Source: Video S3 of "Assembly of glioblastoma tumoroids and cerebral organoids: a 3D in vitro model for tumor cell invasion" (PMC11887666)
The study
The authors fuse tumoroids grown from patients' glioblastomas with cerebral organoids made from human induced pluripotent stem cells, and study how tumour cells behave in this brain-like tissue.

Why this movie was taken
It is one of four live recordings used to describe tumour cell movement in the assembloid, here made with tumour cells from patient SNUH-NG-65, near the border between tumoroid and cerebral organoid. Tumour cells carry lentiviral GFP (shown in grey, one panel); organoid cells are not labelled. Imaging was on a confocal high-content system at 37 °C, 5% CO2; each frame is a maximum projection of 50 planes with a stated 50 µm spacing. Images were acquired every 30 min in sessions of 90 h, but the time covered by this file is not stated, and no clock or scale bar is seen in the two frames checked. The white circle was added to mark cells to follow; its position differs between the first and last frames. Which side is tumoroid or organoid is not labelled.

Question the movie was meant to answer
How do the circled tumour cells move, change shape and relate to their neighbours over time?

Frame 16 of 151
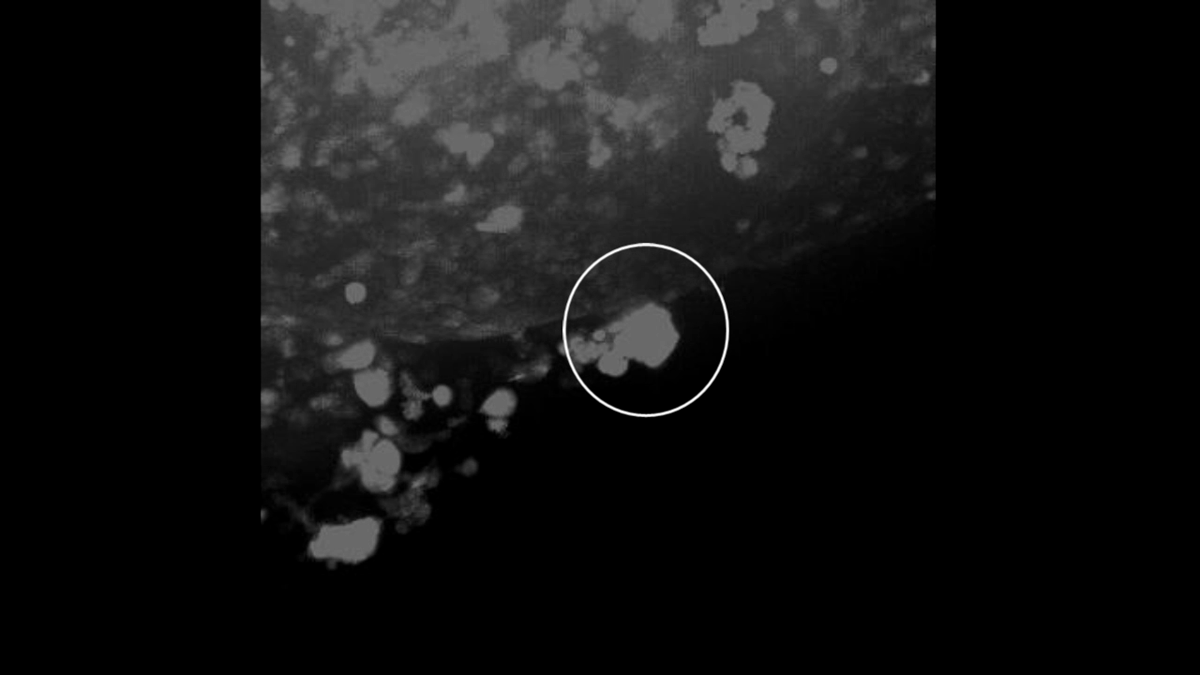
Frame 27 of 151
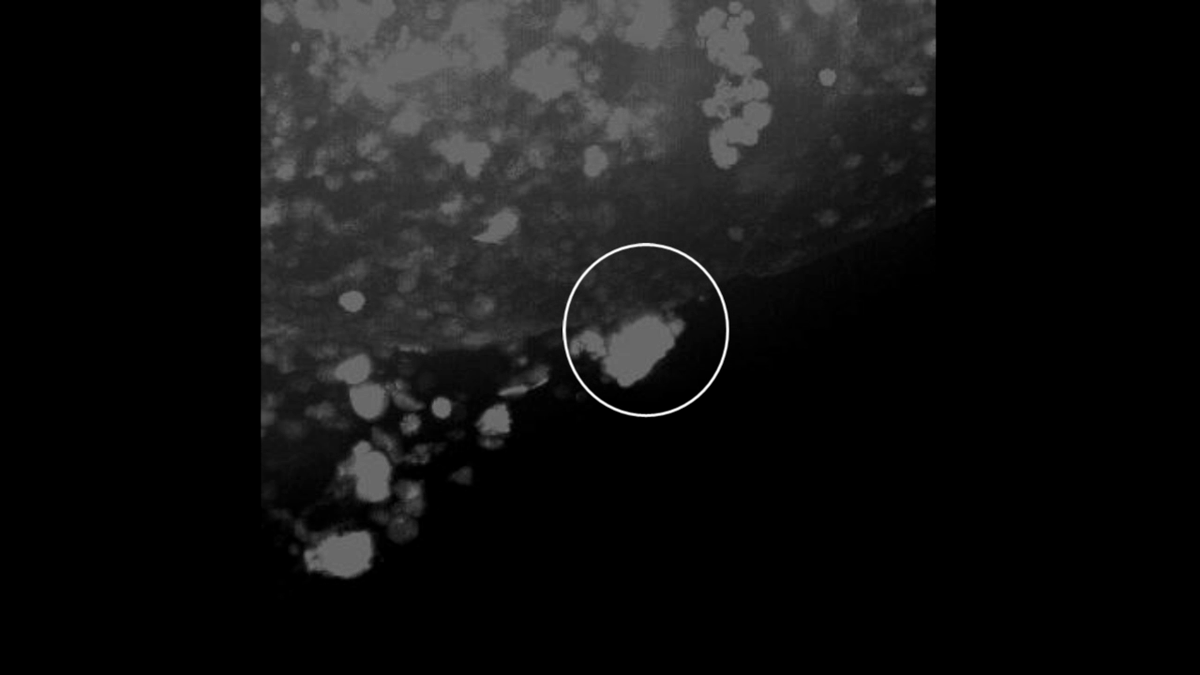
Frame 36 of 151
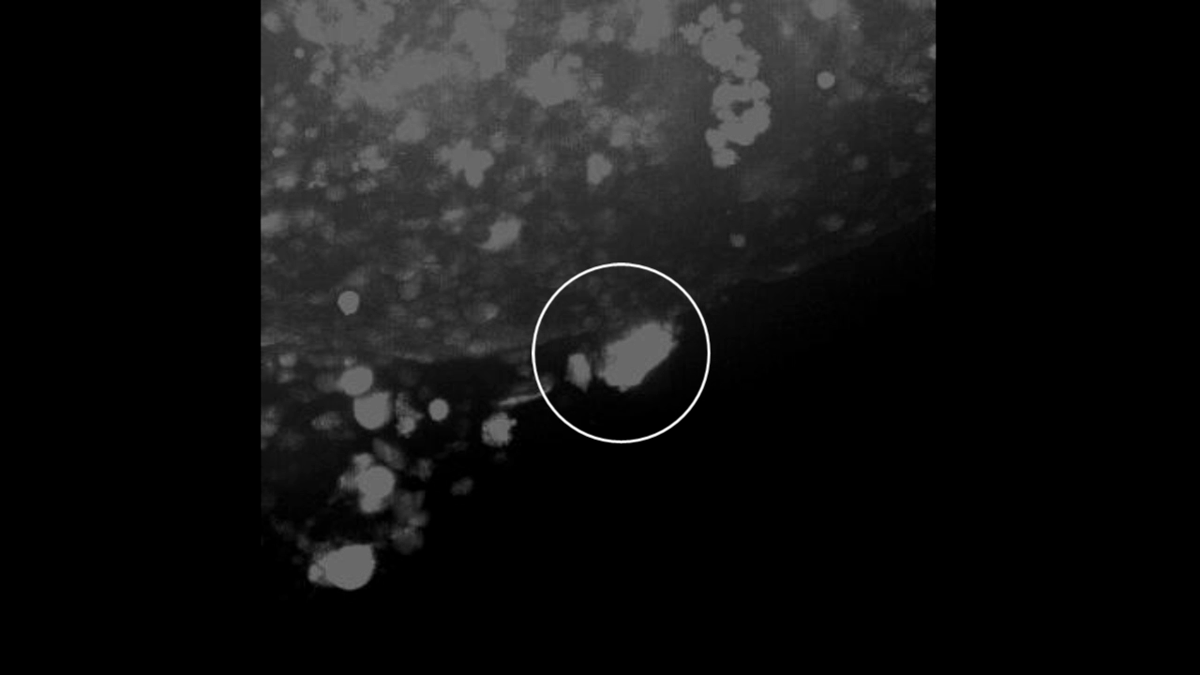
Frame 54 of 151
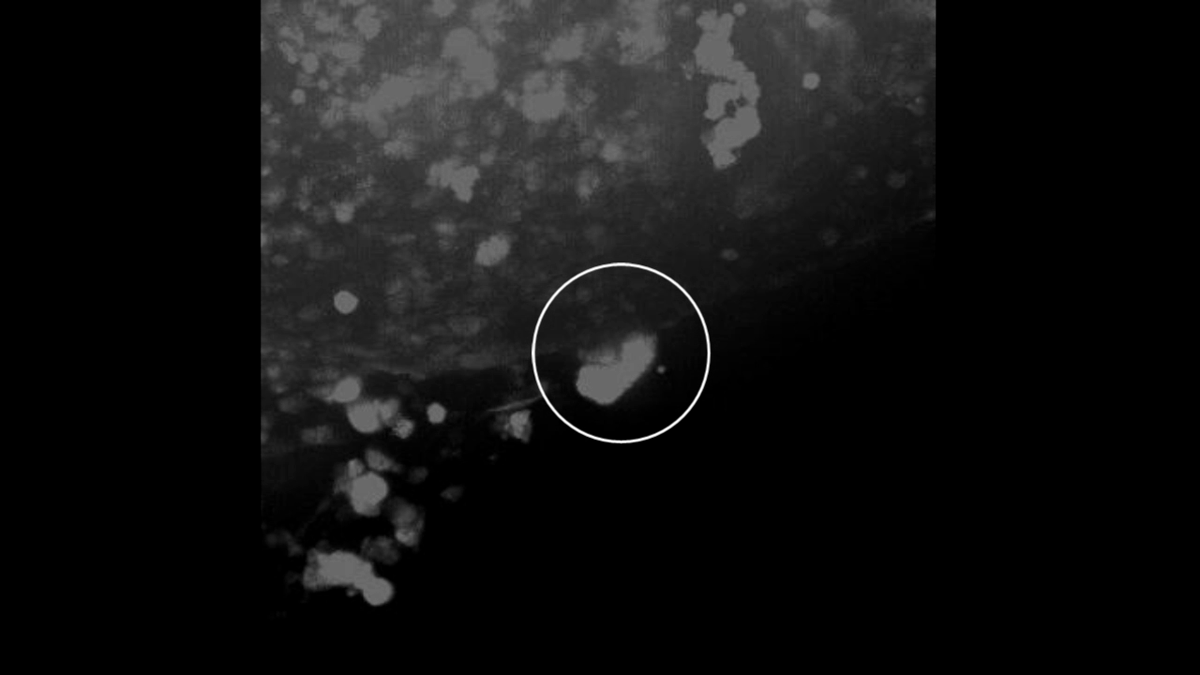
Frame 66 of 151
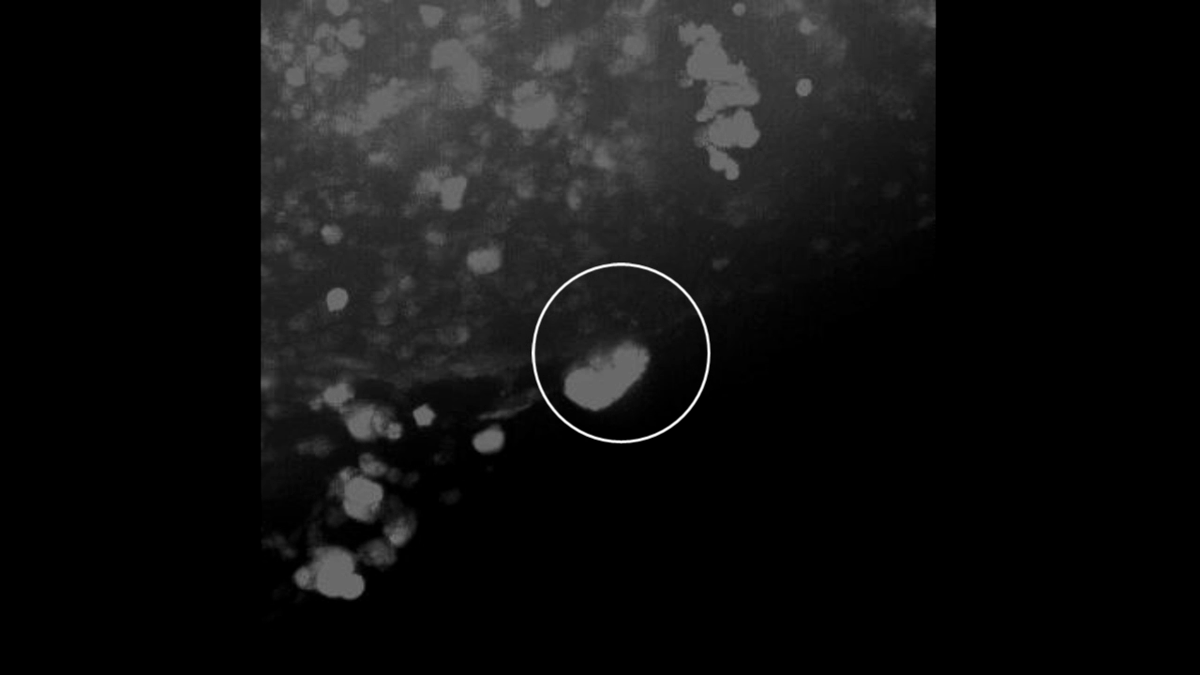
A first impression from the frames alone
Two small tumour bodies stay paired at near-fixed spacing and orientation long after their visible strand is gone. Seen: a thin strand links the round body to granular material around frames 13-18 and then disappears. If the granular ball is the same object throughout, the pair keeps nearly the same separation and tilt from about frame 18 to 151, with only slow closing. Meanwhile each body changes texture and the pair travels outward by more than its own spacing. The distance to the former spindle cell varies widely over the same period. By the end both bodies have a similar knobbly, flower-like form. Earlier notes called the tether temporary and favoured flow. Established: glioma cells can be joined by thin membrane tubes. Inference: a link too thin or dim to see, or a shared matrix fibre, may still hold them. Shared flow is the main alternative.

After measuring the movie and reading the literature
Two "tethered" tumour bodies, but no tether shown
In one movie, one pair of small tumour bodies travels together for 134 frames, but the strand that seemed to join them was the tail of a third cell, and a third body about 140-170 pixels away shares their small wobbles, so being carried together is a better explanation than a hidden tether, although the carrier itself is not seen.

What cannot be tested comes first. The movie is one maximum projection with a stated 50 µm plane spacing, so depth and very thin links are invisible, and there is one pair in one movie. Nothing here shows the cause of the pairing.

The pairing itself is real. The round body and the granular ball can be followed from about frame 9 to 151; between frames 18 and 151 their spacing falls from about 34 to 26 px, the axis turns 13 degrees, and both move about 120 px outward. They slowly close and rotate rather than keeping a fixed geometry.

The tether idea starts from a misread strand. Enlarged frames show three objects: a crescent-shaped third cell is present at frame 1, the round body slides along it, and the ball appears beneath it at about frame 9. The "strand" is the crescent's tail touching or nearly touching the round body. In 23 of 23 sampled frames after that, the straight line between the bodies falls to the level of clear side lanes, while the same measurement detects the crescent.

Is the pair special? By geometry, no: it ranks 22nd of 300 pairs, and seven unlinked tissue pairs hold position as well or better; relative to separation, 14 of 28 outer pairs do better. This meets the first reader's own condition for refutation, although tissue pairs are embedded. By small movements, yes: frame-to-frame wobbles correlate at 0.76, the highest of 300 pairs. But a third body, 136-168 px away, shares them at 0.63 and 0.59, while seven of seven other bright bodies do not. The former spindle cell about 55 px away does not keep station.

Three of 25 tracked bodies therefore move as a loose group. The simplest account is that they ride one unseen, deforming carrier, where nearest neighbours should be coupled best. I put this at 70%. Against it, some A-B coupling remains after allowing for the third body, the third body's coupling is weak early and it briefly moves the other way, and the group is not rigid. A private link stays possible, about 12%. Smoothed correlations alone are permissive, so I rely mainly on the frame-to-frame ones.

Published glioblastoma nanotubes last about an hour, against 134 frames here. The source paper's Fig. 2C includes these bodies without comment, and Fig. 3 shows microtubes only in fixed tissue. The modest lesson: look for a distant co-mover before reading steady spacing as attachment.

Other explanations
1. Private membrane tube or matrix fibre between A and B (about 12%). For: highest correlation of 300 pairs, with an excess beyond body 18. Against: no signal in the gap in 23 of 23 sampled frames, the visible strand was another cell's, and the coupling extends to body 18 with no visible link. A tube too dim or thin to see is not excluded.
2. Direct adhesion or daughter cells (about 8%). For: near-contact by frame 151 and similar form. Against: a dark gap in projection persists, and they appear separately, A from the upper group by frame 3 and B near the large cell at about frame 9. Division was not tested.
3. Jitter confined to some planes (about 5%). Could raise frame-to-frame correlation; does not explain shared slow travel of over 90 px. Global jitter is argued against by the other bright tracks.
4. Chance similarity or other (about 5%). Smoothed tracks do give chance matches: 48 distant pairs exceeded 0.8 in short overlaps. Time-shifted nulls for A-B and A-18 stay below 0.09.
5. Identity swap of the ball: rejected, the track is continuous.

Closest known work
Nearest opened: PMC10931022, live tunnelling nanotubes in U87 and LN229. Same: threads join separated glioma cells, shorten as cells approach and break when stretched. Differs: mean lifetimes 88 and 41 min, against 134 frames here (about 66 h if each frame is 30 min), so a single such nanotube is an unlikely tether.
PMC11887666 (source, opened): microtubes and contacts in fixed samples of this model; no tracked pairs.
PMC12916726 (opened): glioblastoma cells migrate along microtubes; not fixed-distance pairs.
Not opened, abstracts only: PMC9232499 and PMC11095212, oncostreams of spindle cells; PMC10903482, correlated back-and-forth motion in mammary organoids held in collagen.
Left as new: only one descriptive example of three round bodies co-moving over about 170 px in an assembloid projection.

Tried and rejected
Ranking by pair-distance SD, CV or angle: A-B ranks 46th, 267th and 251st of 300 (lowest first), partly because CV and angle depend on separation. Relative displacement divided by separation: A-B 0.34, beaten by 14 of 28 outer pairs, including A-18 and B-18 and two unlinked pairs about 50 px apart (0.23 and 0.31). Dim link in the gap: none above side lanes, although the same profile detects the crescent. Common jitter: not supported by ten bright tracks, raw or median-subtracted. Mid-frequency correlation alone: too permissive, 48 distant pairs over 0.8 among 183 tracks, where with a different common-motion estimate A-B was 0.91, A-18 0.94 and B-18 0.81, so A-B was not the highest of the three. Bright bodies are clipped at about grey 105, so brightness cannot be used for depth.

